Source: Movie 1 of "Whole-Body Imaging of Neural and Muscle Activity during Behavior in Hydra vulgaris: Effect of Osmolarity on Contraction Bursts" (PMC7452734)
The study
The authors test how food, body size, temperature and osmolarity of the medium relate to the behaviour of Hydra, a small freshwater cnidarian, and to its nerve and muscle activity, using animals mounted between coverslips and animals moving freely.

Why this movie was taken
Mounting compresses the body and restricts behaviour, so unmounted animals were also filmed. This is the control-medium example (standard Hydra medium, about 5 mOsm/l). Methods give five animals per well of a glass-bottom dish, 700-750 µm deep, under widefield illumination, in 1-h recordings; the clip covers only part of that. The study used lines expressing the calcium indicator GCaMP6s in neurons or in ectodermal or endodermal muscle cells, but which line is shown is not stated; this movie was used for behaviour, not calcium measurement. Single greyscale panel. Filmed at 2 Hz, sped up 40-fold; the printed clock runs from 0 s to 996 s. Scale bar 1 mm.

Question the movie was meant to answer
What do unmounted Hydra do in control medium over this time, in body shape and in position in the dish?

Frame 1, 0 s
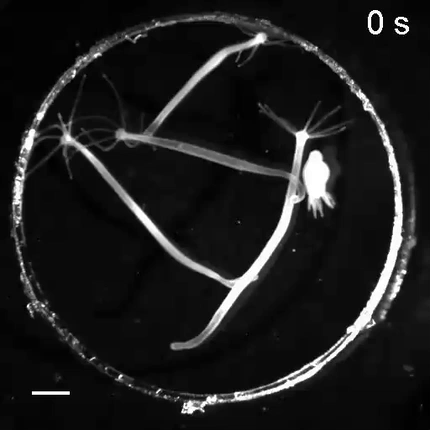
Each Hydra is a two-layered tube around a water-filled gut, with a mouth and ring of tentacles at one end and an adhesive basal disc at the other. From other work, epitheliomuscular cells move it: ectodermal fibres run lengthwise and shorten the body, endodermal fibres run around it and can narrow and lengthen it, with the enclosed water as hydrostatic skeleton. Separate networks of the nerve net are linked to contraction bursts and to elongation. In dilute medium of about 5 mOsm/l, water enters the tissue by osmosis and must be removed, which probably ties contraction to osmotic load. Without compression, the animals can show how they alternate between extension and contraction, and whether they relocate by releasing the foot.

At 0 s the five animals occupy two opposite states. Four are long and slender, the longest about 6-7 mm, with thin tentacles spread from the head. The fifth is a squat body little over 1 mm long with stubby tentacles, so its longitudinal muscle has probably shortened it strongly. Its brightness may largely reflect the same fluorescent tissue packed into less area, so it cannot be read as calcium. Overlapping bodies hide some feet, and one frame cannot show which are attached.

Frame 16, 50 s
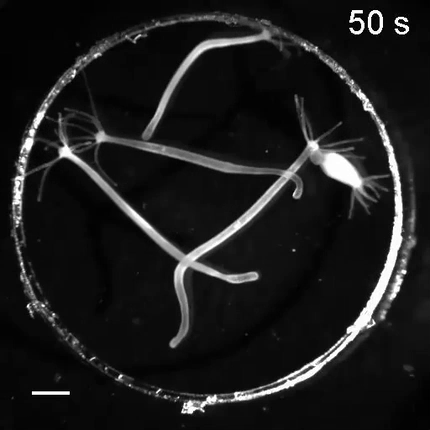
The five Hydra change body shape without visibly changing place: each basal end stays close to where it was while the head end moves, so all five are probably attached. Two feet that were hidden beneath a neighbour are now exposed, at about their original positions.

The contracted animal is starting to relax. Its body lengthens from roughly 1.2 to 1.5 mm, its tentacles lengthen and spread, and a dimmer stalk appears above the foot. Between about 32 and 50 s its head also swings around that foot. Ectodermal longitudinal muscle is probably releasing, while uneven tone on opposite sides could steer the swing.

The longest animal bends just above its fixed foot, sweeping its column across at similar length. It looks narrower and dimmer, but this could be tissue thinning or a change of height, so calcium cannot be inferred. Two other columns lengthen by about 0.5 mm. No animal shows a whole-body contraction, which fits slow elongation and postural sway.

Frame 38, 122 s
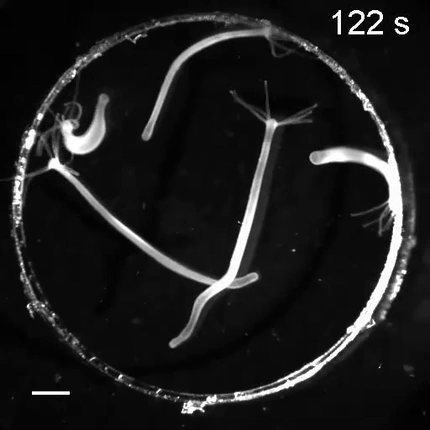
One Hydra, the column with the hooked foot, has given up its basal attachment, so the earlier inference that all five were attached no longer holds. The foot stays put through 66 s, but by 72 s it has slid about 0.8 mm while the column is still long. By 86 s the body has shortened from nearly 6 mm to about 1.5 mm, drawing the foot toward the head. Release thus precedes most of the shortening, which probably reflects strong ectodermal longitudinal contraction. The head starts more than 2 mm from the dish edge and is itself drawn almost 1 mm toward it, where its tentacles reach, so the tentacles are probably anchored there and shorten too. By 122 s the body has partly re-extended into a J, with the foot swung aside. This resembles the start of a looping or somersaulting step, but no new foothold is visible yet.

The formerly contracted animal keeps relaxing, passing 2 mm and reaching the rim from its unmoved foot. The other three feet also hold while their columns bend and sway, so relocation is individual, not a synchronous group response.

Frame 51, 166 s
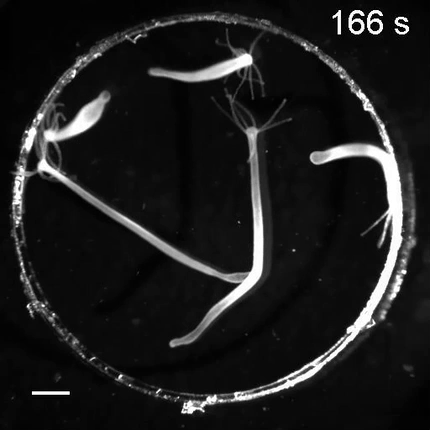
A second Hydra, the one whose head lay at the upper rim, now gives up its basal attachment. Its foot holds through 136 s, but by 146 s it has swung almost 2 mm toward the neighbours' tentacles while the column straightens to over 5 mm. Between 160 and 166 s the body halves to about 2.6 mm, drawing the foot headward while the head barely moves. This repeats the first animal's order, release before shortening, and again suggests ectodermal longitudinal contraction against tentacle anchorage. Whether neighbour contact helped dislodge the foot is unclear.

The first detached animal has probably regained a foothold: its foot stays put while the J-shaped column shortens to a stout body of about 1.5 mm by 146 s, then re-lengthens slightly. Its foot has shifted, but its head remains near the rim, so this is not a completed step.

The other three mainly bend or sway. The feet of the longest animal and of the formerly contracted one visibly hold; the longest animal's swaying column comes to cover the foot of the other long animal, whose head lies at the left rim.

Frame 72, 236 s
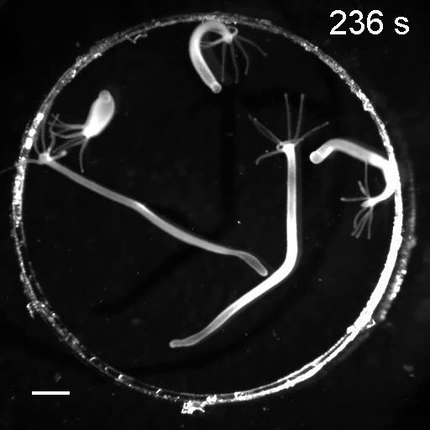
The same whole-body shortening now moves different ends of different Hydra, depending on which end is anchored. The first detached animal lengthens to about 2.3 mm by 190 s, then collapses to under 1 mm by 200 s. Its foot stays put while its head is drawn away from the rim, which strengthens the case for a new foothold and nearly completes its step. It only begins re-extending by 236 s.

The second detached animal shortens further, to about 1 mm by 180 s, then swings its foot around beneath the head. From 200 s the foot barely shifts while the body re-lengthens into a hook, so it has probably reattached.

The formerly contracted animal also shortens to roughly 2 mm by 180 s, then recovers its length over a fixed foot. Fast shortening and slower recovery fit ectodermal contraction followed by relaxation.

The two longest animals stay extended. As the longest sways aside, its left-rim neighbour swings its stalk sharply at 230 s, and by 236 s the uncovered foot lies about 0.2 mm from its old place, so that basal grip is probably loosening. Contraction remains individual, and osmotic load cannot be separated from locomotion here.

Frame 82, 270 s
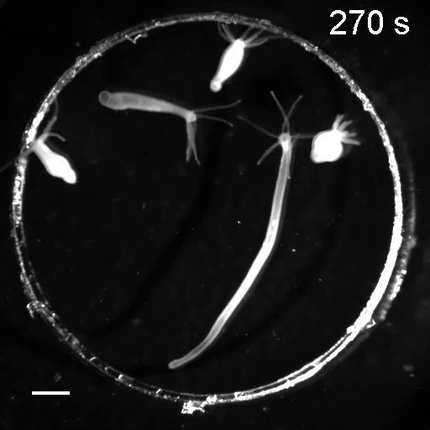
Contraction now does different work depending on which end grips. The formerly contracted Hydra shortens from about 3 mm at 242 s to a ball under 1 mm by 270 s, and the second detached animal halves its length after 262 s. Both pull their heads in toward feet that stay put, which supports the earlier inference that the second had reattached.

A third Hydra, the long one with its head at the left rim, does the reverse. Its loosening foot wanders another 0.4 mm between 236 and 252 s while the column stays nearly 7 mm long; the column then collapses to about 3.6 mm by 260 s and 1.4 mm by 270 s, hauling the foot headward. Again, release precedes shortening. The remaining long animal's foot also shifts about 0.5 mm between 252 and 260 s as its column straightens at similar length, so it has probably slipped or let go. It slips as its neighbour collapses, but the movie cannot show whether one disturbed the other.

The first stepper re-extends to about 2.4 mm, swinging its head around its new foothold. The three contractions cluster but start seconds apart, so a shared trigger is not established.

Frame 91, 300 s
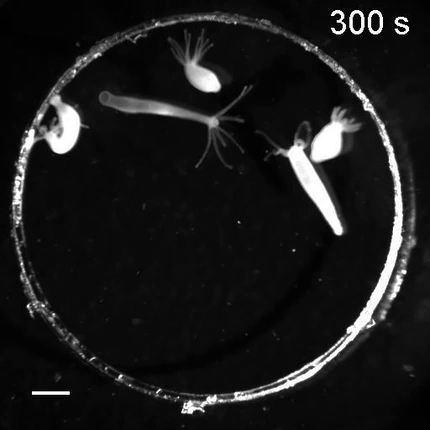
The fourth Hydra, the longest, has now let go, leaving only the initially contracted animal that has not visibly released its foot. Its foot creeps another 0.4 mm by 292 s while the column stays near 7 mm, supporting the earlier suspicion of slip or release. The body then shortens to under 4 mm by 296 s and about 2.6 mm by 300 s, and its foot swings across to the other side while the head moves little. Ectodermal muscle probably pulled the freed foot toward tentacle anchorage. More than 30 s separate the first slip from this collapse, so elastic recoil alone would have to have been held back by a weak remaining grip; uneven contraction or recoil could have added the swing.

The third Hydra, already detached, bends into a C and carries its foot past its head toward the rim by 290 s. The foot then stays put, so it may be regaining a grip. The second animal shortens to about 0.8 mm, then swings its head around a fixed foot, reinforcing its reattachment.

The first stepper extends to 3 mm, and the initially contracted animal starts relaxing. Opposite phases again argue against synchronous control across the group.

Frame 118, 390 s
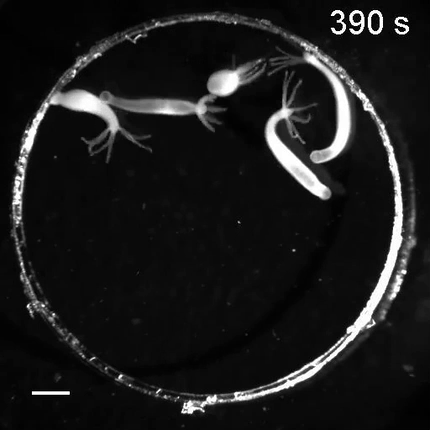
The Hydra have moved from letting go to regripping, and all five now extend or contract over feet that stay put.

The third animal completes its step. Its foot holds beside the rim while the bent column opens; between 360 and 372 s the head leaves the rim, then swings inward as the body reaches about 2 mm. This supports the suspected foothold, with tentacle grip probably released last.

The fourth animal shortens to about 1.7 mm as its foot swings; from 330 s the foot scarcely shifts while the body bends and re-lengthens to nearly 3 mm, so it has probably reattached. The initially contracted animal extends past 3 mm over its original foot.

The second extends to about 2 mm, balls up by 346 s, then tips its head to the opposite side. The first stepper keeps lengthening to about 4.5 mm, its tentacles overlapping the fourth's, and only between 386 and 390 s shortens to about 2.7 mm, pulling its head in to a fixed foot. Overlap had lasted many seconds before this, so contact as the trigger is uncertain.

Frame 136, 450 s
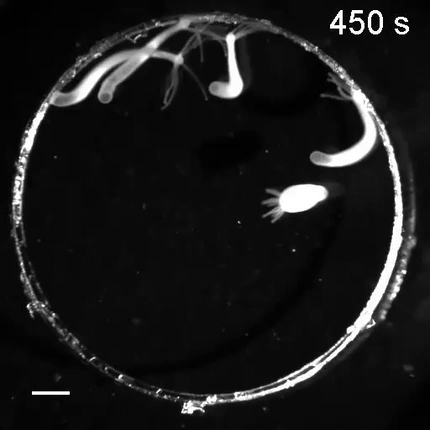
All five Hydra now behave as anchored animals: each foot holds its place while the column contracts, lengthens or swings over it, so relocation has paused. The fourth animal gives the strongest test. It swings its roughly 3.5-mm column toward the second animal, then between 440 and 450 s collapses to about 1.3 mm, drawing its head in to an unmoved foot. This strengthens the case for reattachment and suggests a rapid ectodermal longitudinal contraction.

Elongation is slower. The third animal shortens to about 1.5 mm by 400 s, then takes some 50 s to reach nearly 4 mm, crossing the first stepper; longitudinal relaxation plus endodermal circular tone probably drives this. The second re-extends from its ball to about 2 mm, and the first stepper brings its head to the rim.

The initially contracted animal shortens to about 2 mm by 430 s and partly recovers, its head shifting some 1.7 mm along the rim, so any tentacle grip there is changeable. Heads near the rim could precede new steps, but no foot releases.

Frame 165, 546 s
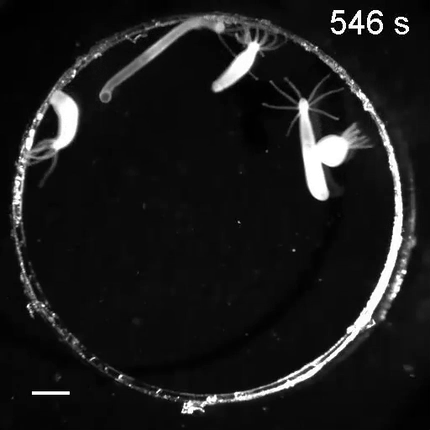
All five Hydra continue their contraction and elongation cycles over fixed feet, so the pause in relocation lasts another 96 s. Between 482 and 512 s the third animal and the initially contracted one each collapse from over 3 mm to about 1 mm or less, pulling their heads away from the rim. This fits ectodermal longitudinal contraction. The third's foot visibly holds; the other's stays close until the fourth animal's column covers it.

Recovery diverges. The initially contracted animal stays balled, while the third re-extends to about 1.6 mm and points its head the opposite way. The fourth turns its head by 500 s, then lengthens to about 2.5 mm and spreads its tentacles, probably through longitudinal relaxation with endodermal circular tone. It overlaps its neighbour during that collapse, but contact as the trigger is unproven.

The first stepper slims and stretches along the rim, while the second shortens only after 530 s. Contractions cluster without group-wide synchrony, and rim contact need not lead to a step.

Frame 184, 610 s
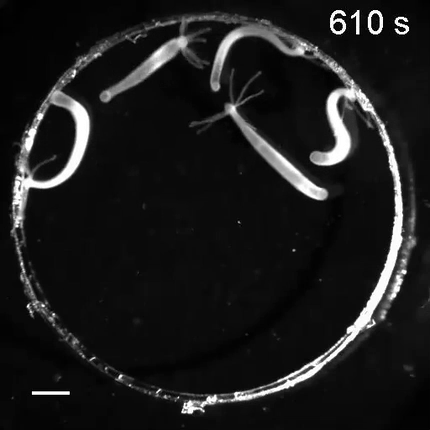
Elongation now dominates, and the Hydra lengthen over feet that still hold, so the pause in relocation continues. The initially contracted animal leaves its ball by 556 s, reaches the rim with its head by about 566 s, and lengthens to roughly 3 mm. Its foot, uncovered as the fourth animal swings away, then stays put. With its head near the rim, the column folds into an S, as if it lengthens faster than its ends separate; uneven muscle tone could also bend it.

The second and third animals similarly grow to about 3.5 mm or more and bow between foot and rim, probably with tentacles gripping. The fourth stretches to over 3 mm in open water. Longitudinal relaxation with endodermal circular tone would explain this.

The first stepper does the opposite: after staying near 4 mm through 600 s, it shortens to about 2.5 mm by 610 s, withdrawing its head from the rim. Thus a stretched, rim-contacting posture can end in contraction without foot release.

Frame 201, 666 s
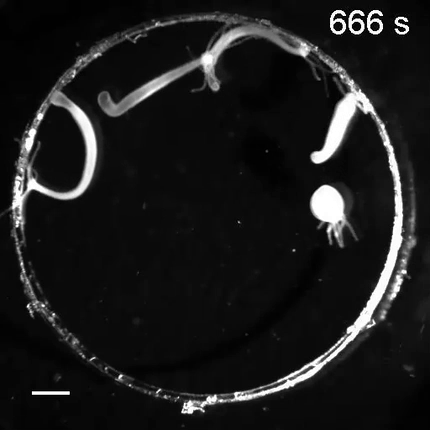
The pause in relocation continues: all five Hydra keep their feet in place while their columns change length. The fourth collapses from over 3 mm to about 1.2 mm within 10 s, then balls up under 1 mm by 630 s. Its head is pulled toward a foot that visibly holds at first, fitting strong ectodermal longitudinal contraction. It stays balled through 666 s while its short tentacles pivot to the opposite side, so uneven muscle tone may steer it even when contracted.

The initially contracted animal shortens from roughly 2.7 to 1.8 mm, mostly after 656 s. With its foot fixed and head at the rim, contraction takes up the S-shaped slack rather than moving either end.

The first stepper re-extends to nearly 3.5 mm, hooks above its foot, and by 640 s drapes its tentacles over the second's stalk. The second does not contract, weakening neighbour contact as a sufficient trigger. The third's bow grows past 4 mm, probably by longitudinal relaxation with endodermal circular tone.

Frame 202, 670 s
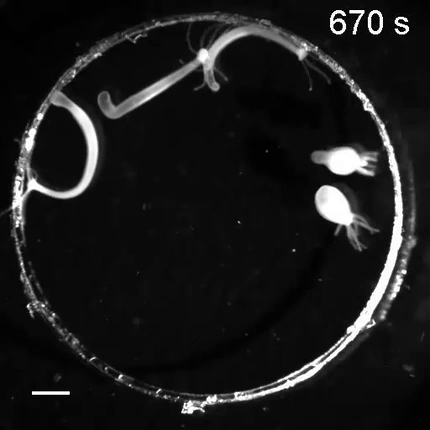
The initially contracted Hydra carries its shortening through to the point where its head comes away from the rim. Having already used up the slack in its folded column, it shrinks from about 1.9 to 1.25 mm in 4 s, and its head moves some 1.7 mm while its foot holds. The basal disc therefore outlasts the tentacle grip, though the tentacles may have let go actively rather than been torn free. The column balls up but a dimmer, narrower stalk remains above the foot, so ectodermal longitudinal contraction is probably strongest in the upper body. The head also swings round instead of coming straight in, which suggests recoil or uneven tone.

Its close neighbour, the fourth animal, does the opposite: it starts leaving its ball, becoming an oval of about 1.2 mm with longer tentacles. Longitudinal muscle is probably relaxing there, so even adjacent animals keep separate rhythms.

The other three barely change, apart from small head and tentacle movements, and no foot visibly releases.

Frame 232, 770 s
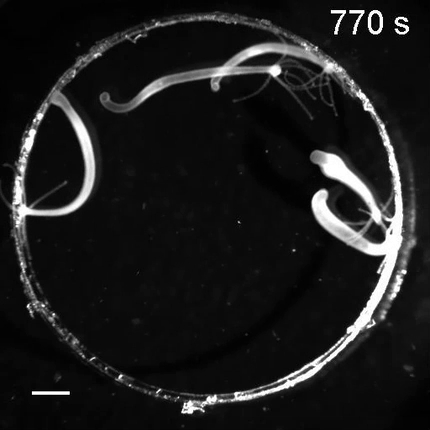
Elongation dominates again, and all five Hydra keep their feet in place, so the pause in relocation continues. The initially contracted animal first tightens: by 686 s its stalk disappears into, or under, a ball under 1 mm across. It stays balled through 736 s, then lengthens to about 2.5 mm by 770 s. Its upper column narrows while its lower body stays broad, so longitudinal relaxation and endodermal circular tone are probably uneven along the tube. The fourth animal, already relaxing, reaches the rim with its head by 686 s and slowly grows to about 2.5 mm.

The first stepper swings its head off the rim after 702 s and stretches to nearly 5 mm across the second animal. Their spread tentacles overlap, yet neither contracts, further weakening contact as a sufficient trigger.

The second and third animals change length little; their heads swing clear, then settle about 0.8 mm farther along the rim. Tentacle contact is thus probably renewed repeatedly without a step.

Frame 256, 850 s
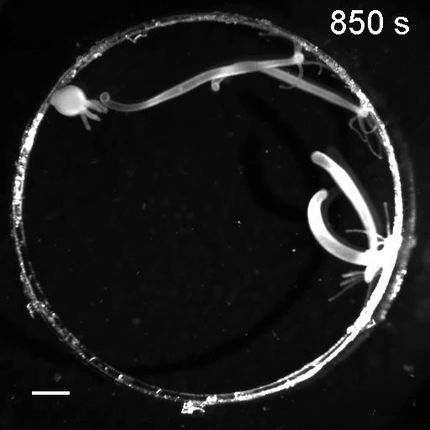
Four of the Hydra hold or increase their extension while one contracts, and since no foot relocates, the pause in stepping continues. The third animal stays bowed at over 4 mm through 822 s. By 836 s it has pulled its head off the rim and shortened to about 2.3 mm, and by 850 s it is a ball near 1 mm with stubby tentacles. Its foot holds, so the tentacle grip again yields before the basal disc. Ectodermal longitudinal muscle has probably contracted in both column and tentacles.

The initially contracted animal reaches the rim by about 796 s. Its broad lower body slims into a more even column of about 3 mm, supporting the suggestion that relaxation began unevenly along the tube.

The first stepper passes 5 mm, its head moving to near the rim. The second straightens past 4 mm as its head shifts about 1.4 mm along it. Neither joins the third's contraction. The fourth stays bowed; its head is hard to separate from its neighbour's.

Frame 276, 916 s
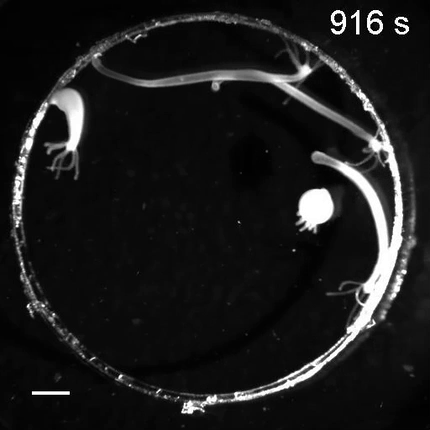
The pause in relocation ends as the first stepper gives up its basal attachment again. Its hooked foot holds through 896 s; the stalk starts to unroll at 900 s, the foot has moved about 0.4 mm by 906 s, and by 910 s it has swung about 1 mm to the rim, while the column stays over 5 mm long. The basal disc has thus let go with no body collapse beforehand, the order seen in earlier releases. The foot then barely moves to 916 s, too short a time to judge a new grip. The third animal's tentacles lay close to this foot beforehand, but a causal role is unproven.

The fourth contracts from its bow to a spindle of about 1.8 mm by 906 s, then a ball under 1 mm by 916 s. Its head leaves the rim while its foot holds, fitting ectodermal longitudinal contraction. The initially contracted animal, now separable from it, instead reaches over 4 mm along the rim without joining in.

The third stays balled until about 892 s, then re-extends to some 2 mm. The second's head shifts nearly 1 mm along the rim over a fixed foot.

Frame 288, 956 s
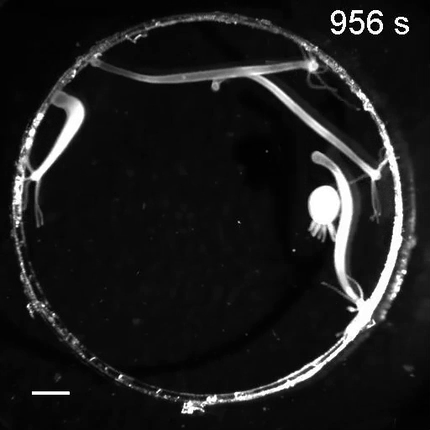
Release of the foot does not commit a Hydra to a somersault. The first stepper's foot stays at its new rim position for all 40 s, and its nearly 6-mm column straightens instead of collapsing as it did after its earlier release. A taut column between two steady ends suggests the basal disc has regripped, a roughly 1-mm foot shift by sliding or swinging, though weak contact is possible.

The initially contracted animal bends without shortening much: after 942 s its 4-mm column peels from the rim and by 956 s bows into an S beside the fourth, foot fixed. Uneven longitudinal tone is a likely cause. The fourth stays balled under 1 mm, but its tentacles lengthen from 950 s, so they probably relax ahead of the column.

The third reaches the rim with its head by 922 s and extends to nearly 3 mm. The second's head shifts almost 1 mm, and its tentacles overlap the initially contracted animal without prompting contraction.

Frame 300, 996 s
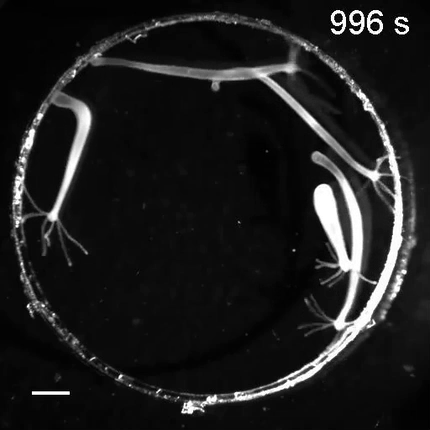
All five Hydra finish the clip with feet holding, so elongation over fixed feet dominates. The fourth leaves its ball, reaching about 1.7 mm by 970 s and 2.2 mm by 996 s. Its tentacles spread and its upper column slims while the basal part stays broad, repeating the uneven relaxation seen in the initially contracted animal; endodermal circular tone probably squeezes the upper tube first.

The initially contracted animal straightens its S and lengthens by about 0.5 mm, its head sweeping on and off the rim. The third's head leaves the rim after 970 s, yet its column grows to about 3.7 mm, so losing tentacle grip need not mean contraction. The second only moves its tentacles.

Between 990 and 996 s the first stepper's head pulls about 0.8 mm from the rim, its tentacles blurred by movement or lifting. Its foot holds, supporting regrip; this may begin a contraction.

Overall, four animals released their feet at least once, individually, between long anchored bouts of contraction and elongation.

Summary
Hydra moves as a muscular tube on a water-filled gut. Ectodermal longitudinal fibres probably drive its fast shortening (about 10 s or less in the clearest cases), and longitudinal relaxation with endodermal circular tone its slower elongation (tens of seconds). In a companion recording of a mounted animal in control medium, the ectodermal muscle signal rises as the body balls up, which fits this. What shortening achieves depends on which end grips. With the foot fixed, it pulls in the head; with the foot free and the tentacles probably anchored, it hauls the foot headward.

At 0 s four animals were extended and one was contracted. Four released their feet one after another: at about 66-70 s, 136-140 s, 230-252 s and from 252-260 s. Each later shortened, swung the foot and regripped, all by about 390 s. Until about 896 s all five contracted, elongated and bent over fixed feet, out of step with one another. The first stepper then shifted its foot about 1 mm to the rim by 910 s without collapsing and probably regripped by 956 s. The initially contracted animal kept its original foothold.

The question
Unmounted Hydra in control medium cycle individually between balls of about 1 mm or less and columns of roughly 3-7 mm, while bending and sweeping their heads. They also relocate, mostly by somersault-like steps: comparing 0 s with 546 s, four feet lie about 2 to 7 mm from their starting places, whereas the fifth scarcely moves. Stepping is concentrated before about 390 s (releases to collapses at 66-86, 136-170, 230-270 and 252-300 s), with one later shift (900-910 s).

The movie answers this clearly for these five animals, but only partly as a general account. It shows one dish for under 17 minutes, overlaps and the rim hide some ends, and attachment is inferred from immobility. It cannot show osmolarity effects or the calcium activity behind the movements.

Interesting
1. The foot moved before the body shortened in all four steps, and the gap varied: under 10 s in the first, about 20 s in the second and third, and nearly 40 s in the fourth. The later shift had no collapse. Detachment may therefore be controlled separately from contraction; in other work, muscle in the basal-disc cells themselves is thought to mediate it [PMC5080974]. The gaps also argue against simple elastic recoil, unless a weak grip remained. Moderately sure; weak pulling could precede visible shortening. Test: image basal-disc adhesion from the side, with neuronal and muscle calcium.

2. After balling up, the initially contracted and fourth animals slimmed their upper columns while the lower body stayed broad (770, 996 s); the fourth's tentacles lengthened first (950 s). Relaxation may be regional, or gut water may be pushed footward. Fairly sure of the shapes, unsure of the cause. Test: image each muscle layer's calcium with a gut-fluid tracer.

3. Stepping clustered early, and three of the four steppers ended with feet nearer the rim. This could reflect settling after transfer, edge preference or a light response; starved Hydra somersault toward light, fed ones do not [PMC11449437]. Low confidence, with one dish. Test: vary acclimation, feeding, illumination and dish size, and film single animals to remove neighbour contact.

